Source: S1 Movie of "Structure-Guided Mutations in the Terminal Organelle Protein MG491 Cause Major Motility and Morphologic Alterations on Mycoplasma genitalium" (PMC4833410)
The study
M. genitalium is a very small bacterium without a cell wall. Its cells are flask-shaped, with a protrusion called the terminal organelle that is involved in adhesion and motility. The authors solved the crystal structure of MG491, a proposed component of this organelle, made strains carrying altered versions of the protein, and examined their shape and behaviour.

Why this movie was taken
It is the unmodified reference, wild-type strain G37, against which the MG491 strains are compared. Cells were grown overnight in 8-well ibiTreat slides and filmed in fresh SP-4 medium at 37°C and 5% CO2 on an inverted microscope. Single panel, greyscale transmitted light (probably phase contrast; not stated for this movie), no fluorescent marker; cells appear dark on a grey background. According to the methods, one image every 2 s for 2 min (61 frames); no clock is printed. Scale bar 5 µm.

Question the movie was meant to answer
How do wild-type cells behave on the surface over two minutes: do they change position, and if so, how many, how fast and how continuously?

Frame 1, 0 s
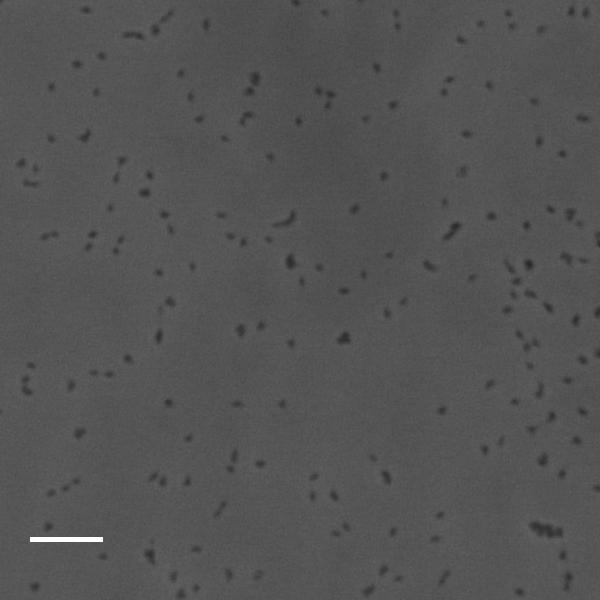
These are wild-type Mycoplasma genitalium cells settled on a surface, most of them lying singly or in twos, with a few short chains and small clumps. Each is only about 0.5 to 1 µm long and has no cell wall, so a membrane and an internal protein cytoskeleton must set its flask shape. Other work shows that the terminal organelle, at the narrow end, carries a complex of the adhesins P140 and P110 around a cytoskeletal core; P110 holds the binding site for sialylated sugars [PMC6203739, PMC7280502]. Cells glide with this tip leading, without flagella or pili, probably through cycles of adhesin binding and release coupled to movements of the core. A new organelle forms before division, and gliding is thought to help daughters pull apart.

The movie sets the wild-type baseline: what fraction of cells glide, how fast and how steadily, before MG491 is altered.

At the start, well over a hundred cells are spread out with bare surface between them, as expected of a strain that attaches and disperses. Several are elongated, but the tip is not resolved, so I cannot assign a leading end. Close pairs could be dividing cells or chance neighbours. One frame cannot separate gliding cells from resting ones; sustained, directed displacement would, whereas jiggling in place would suggest loose attachment.

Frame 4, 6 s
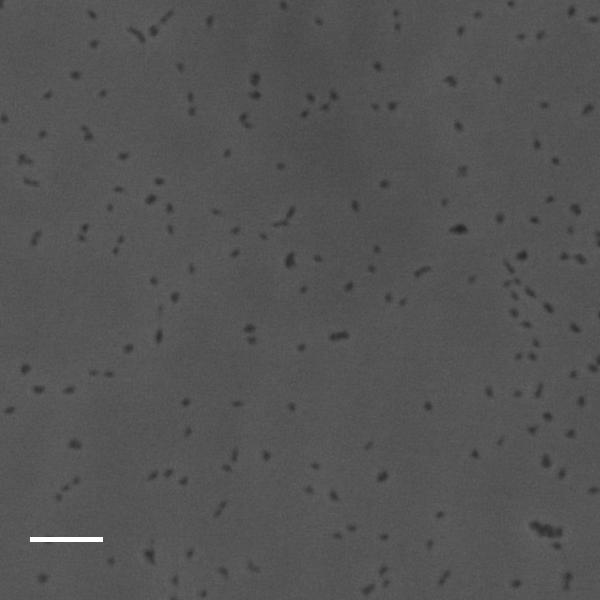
Many of these cells are gliding, each powered on its own. Single cells have moved up to about one body length (around 1 µm) in 6 s, roughly 0.1 to 0.2 µm/s, in small, similar steps from frame to frame. That matches published wild-type gliding speeds. Neighbours head in different directions, while the large clump and several scattered cells stay put, which rules out flow or stage drift; Brownian jiggling would not give such sustained paths.

The adhesins must release and rebind fast enough to let cells advance without leaving the surface, though that cycle is not visible here. Cells that stay put may be pausing, non-motile or held by their neighbours.

Gliding also rearranges contacts: one compact group near the middle of the field stretches into a short row, while some singles converge. So close neighbours are often chance encounters, and separation alone does not show division. Six seconds is too short to tell resting cells from permanently stationary ones.

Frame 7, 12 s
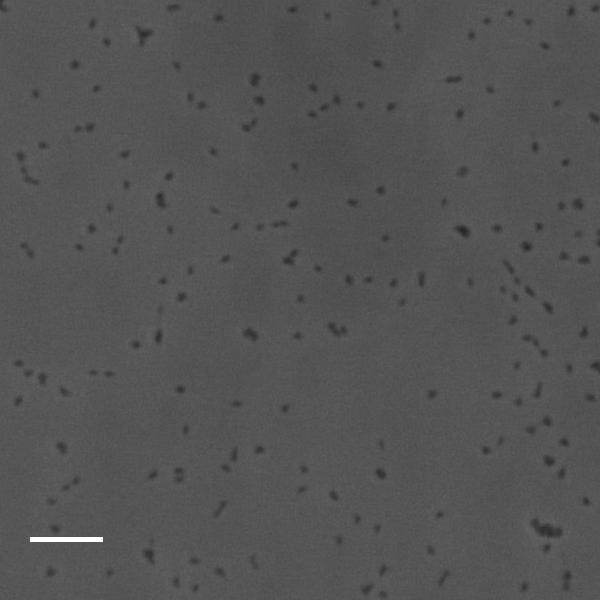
Gliding continues without an obvious break, and most gliding cells now prove to be curving, about equally often clockwise and anticlockwise. Near the middle of the field, one single cell bends smoothly through roughly a right angle while covering 0.3 to 0.4 µm every 2 s (just under 0.2 µm/s, near the top of the range; about 0.1 µm/s is typical), so its drive keeps running as its heading changes. An elongated cell or linked pair nearby swings by about 60° as a unit. In other work, loss of the M. genitalium protein MG217 altered both the organelle's curvature and gliding behaviour [cited in PMC8475190], so these curves probably reflect an organelle set at an angle to the cell body, but the tip is not resolved here. Curvature also means that start-to-end displacement underestimates true speed.

Contacts form and break freely: two cells close in on a resting one to make a row of three, while elsewhere a cell glides off an elongated neighbour that stays put. Adhesion between cells therefore does not always trap them. A sizeable minority, including isolated cells, holds position throughout, so crowding alone cannot explain immobility; these may be pausing or non-motile.

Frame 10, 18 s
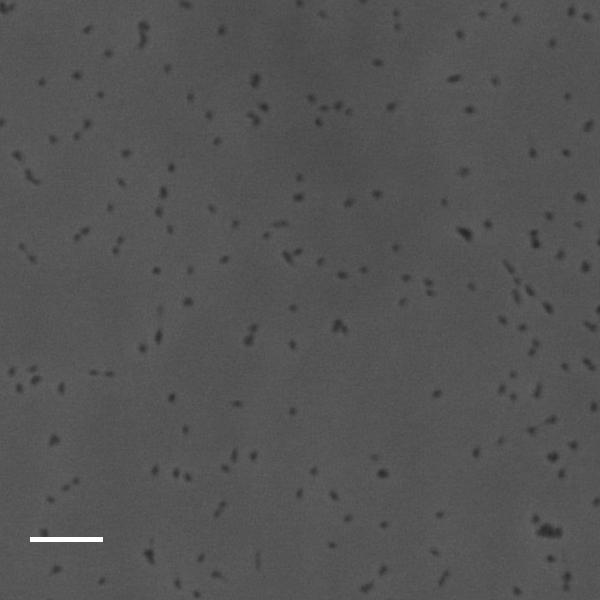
Gliding cells are now pulling contacts apart as well as making them. Beside a stationary string of cells, an elongated unit that glided as one resolves into two bodies by 16 s, still almost touching. Elsewhere a compact group separates until its two cells lie about a body length apart, while two other cells converge and end in contact. Whether these partings are daughters leaving or chance neighbours separating remains open.

One pair is more suggestive: one cell edges away from about 1.2 to 1.6 µm while its partner holds still, and at 18 s a thin link seems to span the gap. It could be a membrane bridge in late division, drawn out by gliding, or simply a narrow cell extension; the image cannot decide.

Free cells typically cover about 0.6 µm in 6 s, the fastest about 1 µm, and one turns by roughly 70° without slowing. The curves are starting to close: the tightest-turning cells have gone once round and are back near their starting points. Even the large clump is not inert: a cell at its edge shifts outward, so some of its members can probably still generate force. Many single cells and pairs have still not moved.

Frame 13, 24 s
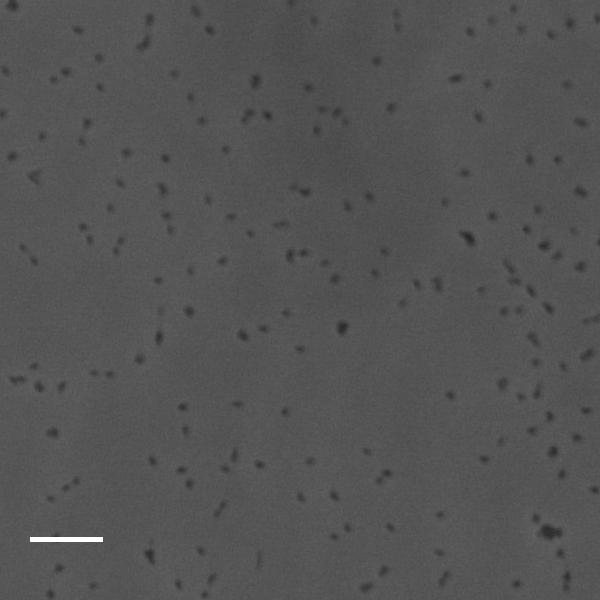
Many gliding cells now prove to be circling in place: about a third of the well-isolated movers have closed at least one full turn by 24 s and lie within about half a micrometre of where they began. Some go clockwise and others anticlockwise. A steady sideways bias in drive would do this, so gliding here often carries a cell round a small patch rather than across the surface.

Circling also makes short-lived contacts routine. Among the scattered cells next to the stationary string, a resting cell loses its pair partner, which glides off to about 1.4 µm, and gains a different neighbour within the same 6 s. Nearby, two touching cells leave in opposite directions and one soon meets another cell. Such partner swapping favours chance collisions over division for many pairs, and suggests that cell–cell adhesion is often weaker than the gliding force.

The linked pair behaves differently: its outer cell stops moving away and swings about 10° around its still partner at a nearly constant 1.6 µm. A tether would do this, but the link is now hard to see and a turning cell could look alike.

The large clump and many single cells remain in place.

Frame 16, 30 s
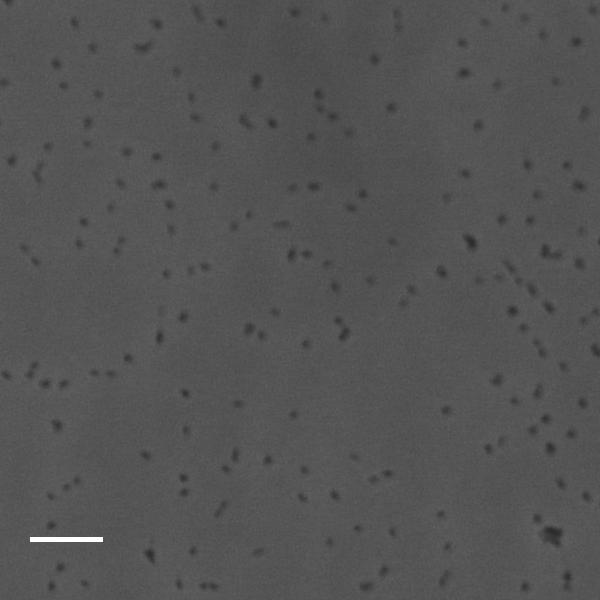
Gliding cells are now folding and unfolding small groups as well as swapping partners. One compact, dark body near the middle of the field lengthens steadily and, by 30 s, resolves into a small cell about 0.9 µm from a longer body. Beside the stationary string the reverse happens: two cells about 1 µm apart meet by 26 s and pack into one dark, compact shape, probably lying against or partly over each other. So a large, dark body need not be one cell, and body counts will miss some.

Just below, an elongated unit splits; one cell leaves to about 1.3 µm, while the other stays put and is met by a third.

The linked pair closes again, from about 1.55 to 1.2 µm, as its outer cell comes back toward its still partner. That cell therefore appears to run round a very small circle beside its neighbour, which explains the earlier widening and swing without a tether or division.

About half of the well-isolated movers have now closed a full circle. One of the fastest covers 1.2 µm in 6 s (0.2 µm/s) toward a resting neighbour, twice the typical pace. Many others still do not move.

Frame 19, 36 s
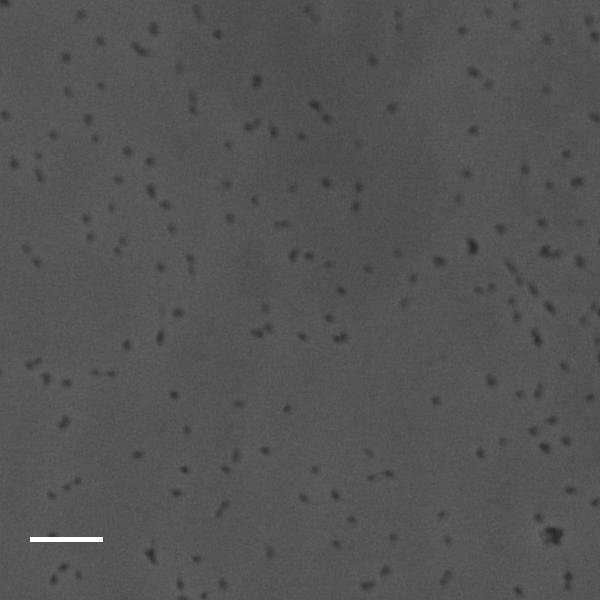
Folded groups are reopening, so packing is reversible. The compact body beside the stationary string lengthens by 32 s and opens into two cells about 1.1 µm apart by 36 s. This supports the earlier reading that two cells lay against or partly over each other, with both still able to leave.

Just below it, the opposite happens: two touching cells pack into a rounder body, and a third glides in to join them as one dark, elongated unit by 36 s. Near the middle of the field, the small cell that emerged earlier moves to about 1.6 µm from the longer body, which now shows two lobes and is probably two cells.

An isolated cell near here turns through roughly 70° while taking steps of 0.3 to 0.4 µm per 2 s, so its drive persists as its heading changes. The string, the large clump and several isolated cells have still not moved, which makes brief pauses a weaker explanation for them, though longer rests remain possible.

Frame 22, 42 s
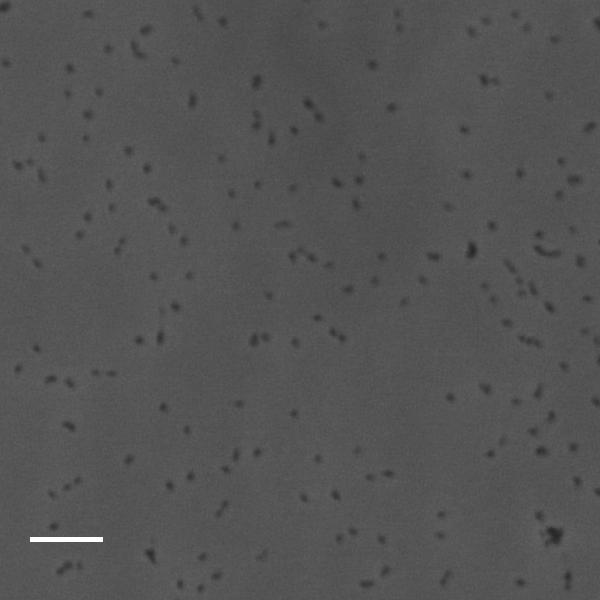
Cells keep opening up the groups they had packed into, which confirms that these were several cells, each able to pull. Below the stationary string, the dark unit of three swings and lengthens from 38 s, and by 42 s shows three lobes in a row. In the middle of the field, the two-lobed body also opens, so with its small neighbour it now makes an arch of three, supporting the earlier reading of two cells. A compact group to the far side of the string stretches into a crescent; independent pulling by its members would explain this, though a turning chain could contribute.

The two cells that unfolded by 36 s now part from 1.1 to about 2.3 µm; one glides up against the string, which still does not yield.

An isolated cell takes near-equal steps of about 0.4 µm per 2 s while curving through some 75°, so speed again holds through a turn. The large clump and many single cells and pairs remain fixed, now for 42 s.

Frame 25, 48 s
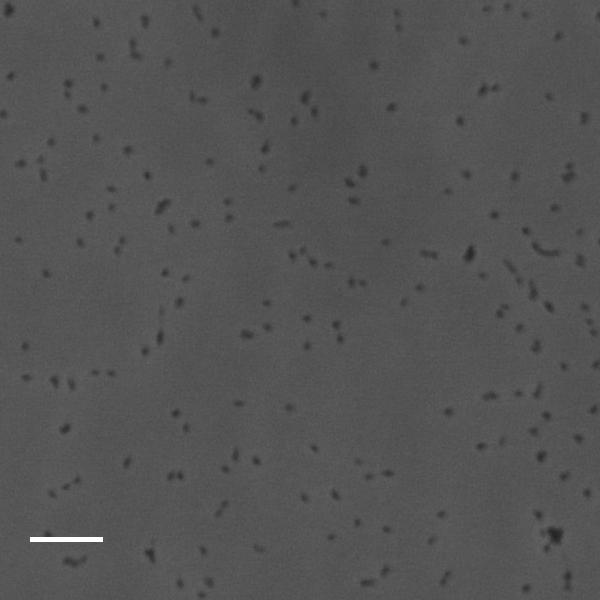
Partner exchange continues, and groups already shown to hold several cells break up unevenly. The row of three below the stationary string divides: one end cell glides off to about 1.7 µm, while the other two pack into a short, dark body by 48 s. Adhesion between cells thus yields at one contact and persists at another in the same group, perhaps because the cells pull in different directions.

Collisions work the other way. Two singles in mid-field approach steadily from about 1.9 to 0.7 µm, and two more meet beside the string. The cell that reached the string now lies against one of its elongated members, and the string still does not move. Beside the crescent, a single cell passes its end and leaves without dragging it.

One isolated cell turns through nearly a right angle at about 0.4 µm per 2 s, so drive remains steady. The large clump and many single cells and pairs stay fixed, so the population remains mixed rather than slowing together.

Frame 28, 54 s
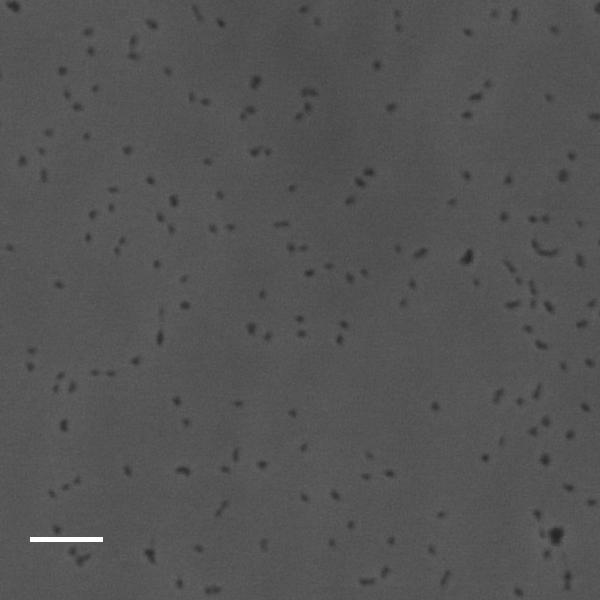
Cells glide along their neighbours as well as away from them, so a contact need not stop a cell. The cell that had come to lie against an elongated member of the stationary string appears to slide along it, and by 52 s a separate body shows at that member's far end. The string still holds position, so its members probably grip the surface more firmly than a passing cell can pull, while the cell-cell contact itself slips.

Linked units also turn. Below the string, the short body packed from two cells lengthens and swings by roughly 60° without separating, and another elongated unit farther along turns by a similar angle. Off-centre or unequal pulling by their members could produce this, but a single strong puller would look alike.

Elsewhere, an elongated, dark body parts into two cells about 1.5 µm apart, while two singles beside the crescent converge from 2.5 to 0.9 µm. Gliding cells still typically cover about 0.6 µm in 6 s, the fastest isolated ones 1 µm or more, and the large clump's core and many singles remain in place.

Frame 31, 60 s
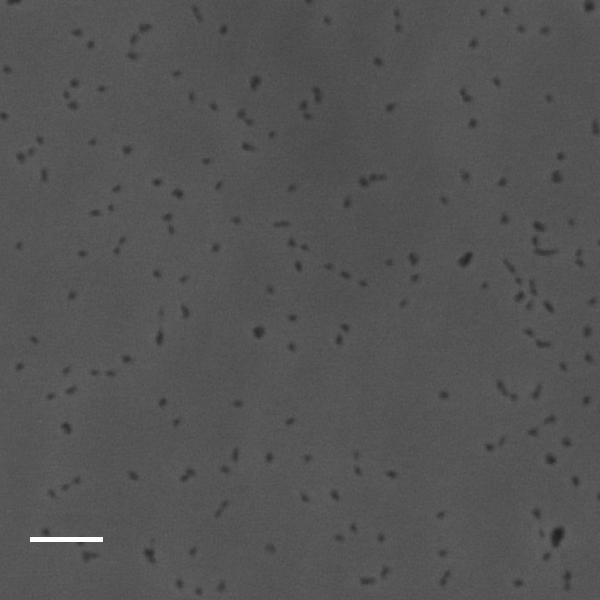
Halfway through the movie, the cells show no collective slowing: typical movers still make about 0.1 µm/s, and gliding still makes and breaks contacts at once. Well-isolated movers have by now gone round about two full circles each, usually in one fixed sense, so neighbours on small circles can meet and part again and again without travelling far.

In mid-field, two cells about 1.25 µm apart converge into one dark, round body by 60 s, probably lying against or partly over each other. Nearby, another pair parts from 1.2 to about 2.3 µm as both cells leave in nearly opposite directions, so each pulls for itself. Elsewhere one cell glides from 1.0 to 1.6 µm away while its partner holds still.

Beside the crescent, the two converging singles pack together and approach its end as a unit. The crescent itself sharpens into a bend, so its joints are flexible and its members can probably pull independently, although a push from the arrivals is possible.

The large clump elongates without leaving its place, perhaps as members rearrange. Several singles, pairs and a row of three remain fixed, keeping the population mixed.

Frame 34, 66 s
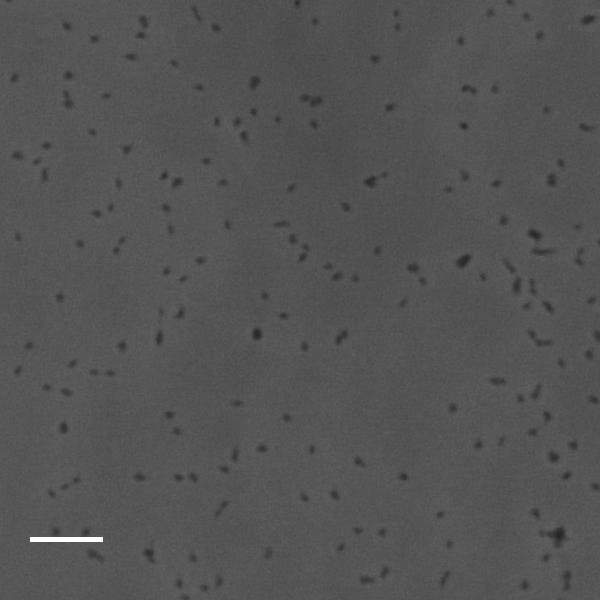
Gliding cells keep re-sorting their contacts, and release can be one-sided. In mid-field, one cell of a touching pair glides off from about 0.9 to 1.5 µm while its partner holds still, so the mover alone supplies the force. Nearby, another pair opens from about 0.7 to 1.3 µm as a third cell closes in, and two more converge from 1.6 to about 1.0 µm.

Below the string, a bent unit divides: one cell leaves to about 2 µm, while the rest stays elongated and swings to a new heading. The short arm of the crescent appears to pack against the arriving pair, while its long arm stays put, so the joint bends without moving the whole chain.

The large clump becomes lobed from 64 s, with a body bridging toward a small neighbour, which supports internal rearrangement by cells still able to pull. The dark, round pair stays packed. An isolated cell covers about 1.35 µm (just over 0.2 µm/s), while a row of three and several singles remain fixed.

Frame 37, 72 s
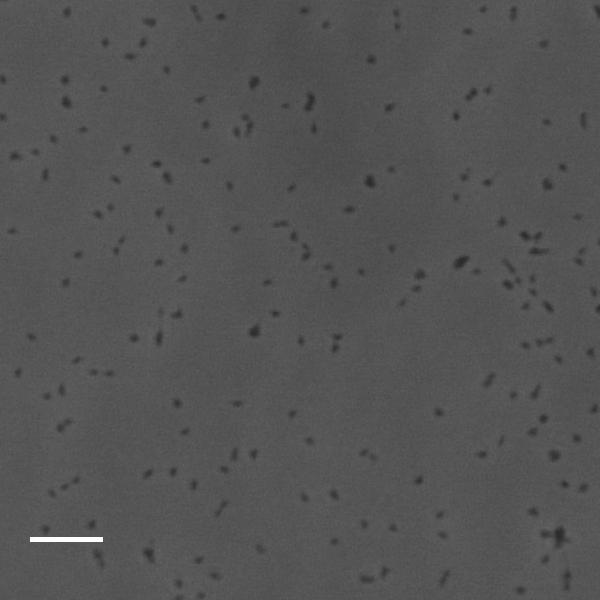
Packed groups now open in several places at once, so tight packing does not stop their members from pulling. At the upper right of the bare central area, a dark body lengthens from 68 s and resolves into two cells about 0.7 µm apart, next to an elongated cell that holds its place. Close by, another dark body opens into a V. Below them, a bent chain straightens into a row of three by 70 s, then loses an end cell, which sits about 1 µm from the remaining pair by 72 s. Unequal pulling along flexible contacts would explain this sequence.

Cells that stay linked turn together: one elongated unit swings steadily through about 60° while its centre shifts only about 0.5 µm, probably because its drive is off-centre.

The dark, round pair remains packed but loses its round outline, perhaps starting to open. Gliding cells still typically cover about 0.6 µm in 6 s, the fastest 1 µm or more, while the row of three and several pairs remain fixed.

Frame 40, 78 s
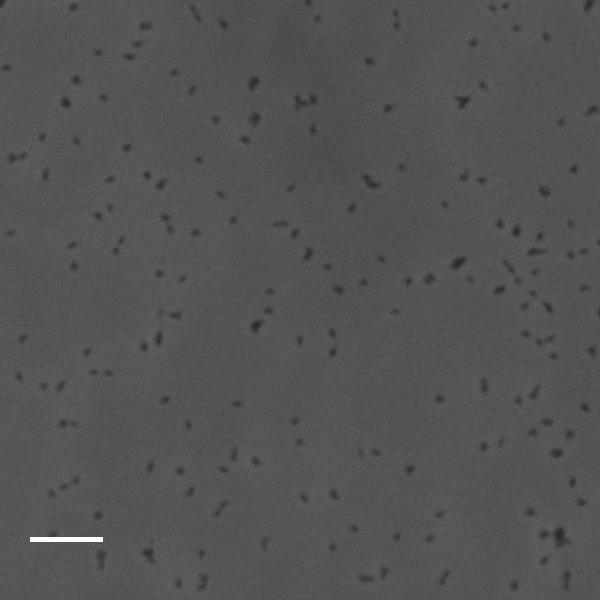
Compact groups keep opening and reforming, with members pulling separately. The dark, round pair packed since about 60 s lengthens from 74 s into two distinct lobes, so it did hold at least two cells, and long packing did not end their ability to move. The two cells next to the stationary elongated cell part from 0.8 to about 1.6 µm. Below the string, the end cell that left the row of three moves off to about 1.35 µm by 76 s and then arcs back to 1.1 µm, while the remaining two stay linked; a cell on a curved path returns to neighbours it has left.

Assembly runs alongside this. Near the top of the field, a linked pair and a single approach and join by 78 s as a three-lobed body, so linked cells can still travel.

Two isolated cells each take steps of about 0.4 µm per 2 s while turning through 80° or more in the same rotational sense. Across the field, however, clockwise and anticlockwise turners are about equally common, so the population has no common handedness even though each cell may have a fixed bias. The row of three at lower left and several pairs remain fixed.

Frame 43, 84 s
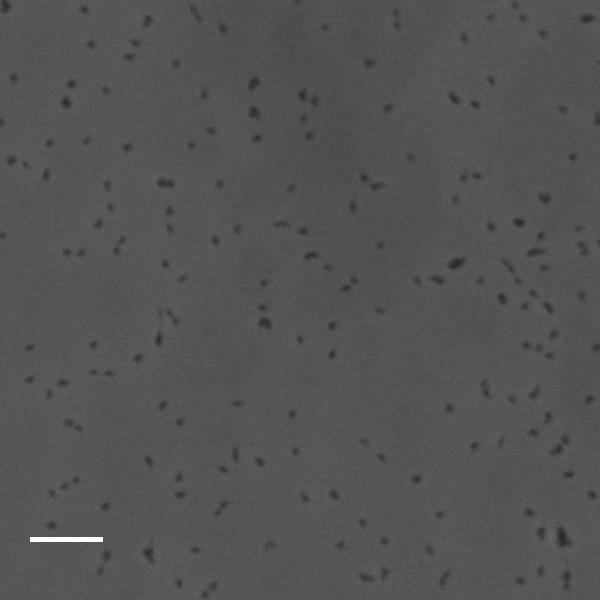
Contacts made by gliding are now being lost within seconds of forming. The three-lobed body near the top of the field comes apart, leaving an elongated unit and a single about 1.5 µm apart, so their meeting looks like a passing collision. Close to it in mid-field, a two-lobed body opens into two cells about 1.1 µm apart.

Joining continues at the same pace: two mid-field singles close steadily from about 1.8 to 0.8 µm as both advance. To the left, a single meets an elongated unit as that unit swings, and they end up in line as one dark body. Two other elongated units rotate by roughly 50 to 60° with little displacement, consistent with off-centre drive.

The fastest isolated cell covers about 1.4 µm in 6 s (just over 0.2 µm/s), roughly twice the typical mover, and the typical pace of about 0.1 µm/s is not falling either. The row of three, several pairs and the string remain fixed, now for 84 s, which makes firm anchoring or lack of motility likelier than short pauses.

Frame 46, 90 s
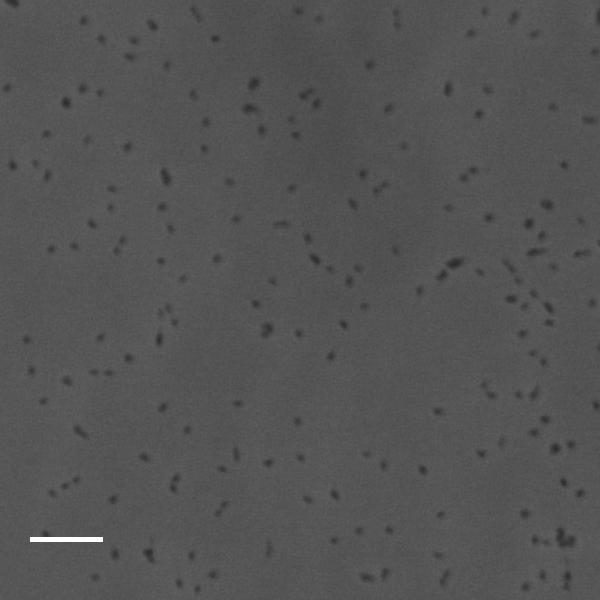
Neighbouring gliding cells curve in opposite senses. Right of the bare central area, one isolated cell turns clockwise by about 80° and another anticlockwise by roughly 50°, both in steps of about 0.4 µm per 2 s. If the angle of the organelle sets curvature, it probably varies between cells, and the repeated circles of individual cells suggest that it is stable within most of them over this time.

Linked units keep pivoting. A dark unit on the left swings by about 65° with little net shift, and another rotates against the large, dark body beside the string. That body is not inert: since the start it has turned slowly clockwise through more than half a turn while its centre crept along an arc of about 1 µm radius, so it too seems to circle, only much more slowly, as expected if several cells pull against each other. Near the top right, an elongated unit and its neighbour part from about 1.5 to 2.7 µm.

The large clump opens into distinct lobes, which supports pulling by its members. Elsewhere a two-lobed unit splits to about 1.45 µm, while two singles converge from 1.2 to 0.7 µm. The row of three, several pairs and the string remain fixed at 90 s.

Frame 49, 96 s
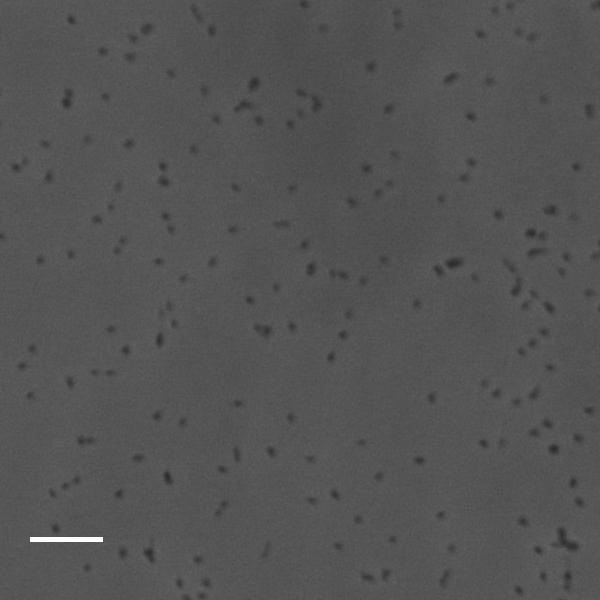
Gliding cells still assemble and disperse groups at the same pace. Below the string, a pair opens from about 0.9 to 2.2 µm as both cells leave, while one of them and two other cells come to lie in a loose row about 1 µm apart. This row arises from converging paths, so a line of cells need not be a chain of daughters.

A dark body glides up to the string and aligns with one of its elongated members, which does not yield. Nearby, a two-lobed unit splits to about 2 µm, its halves moving in opposite directions. The partner of the large, dark body keeps pivoting, now by nearly a right angle, without detaching.

At the large clump, a small neighbour appears to be drawn in or to glide in, while the clump opens into arms. One isolated cell curves through about 60° in steady steps of 0.4 µm per 2 s, so drive persists. The row of three and several pairs remain fixed.

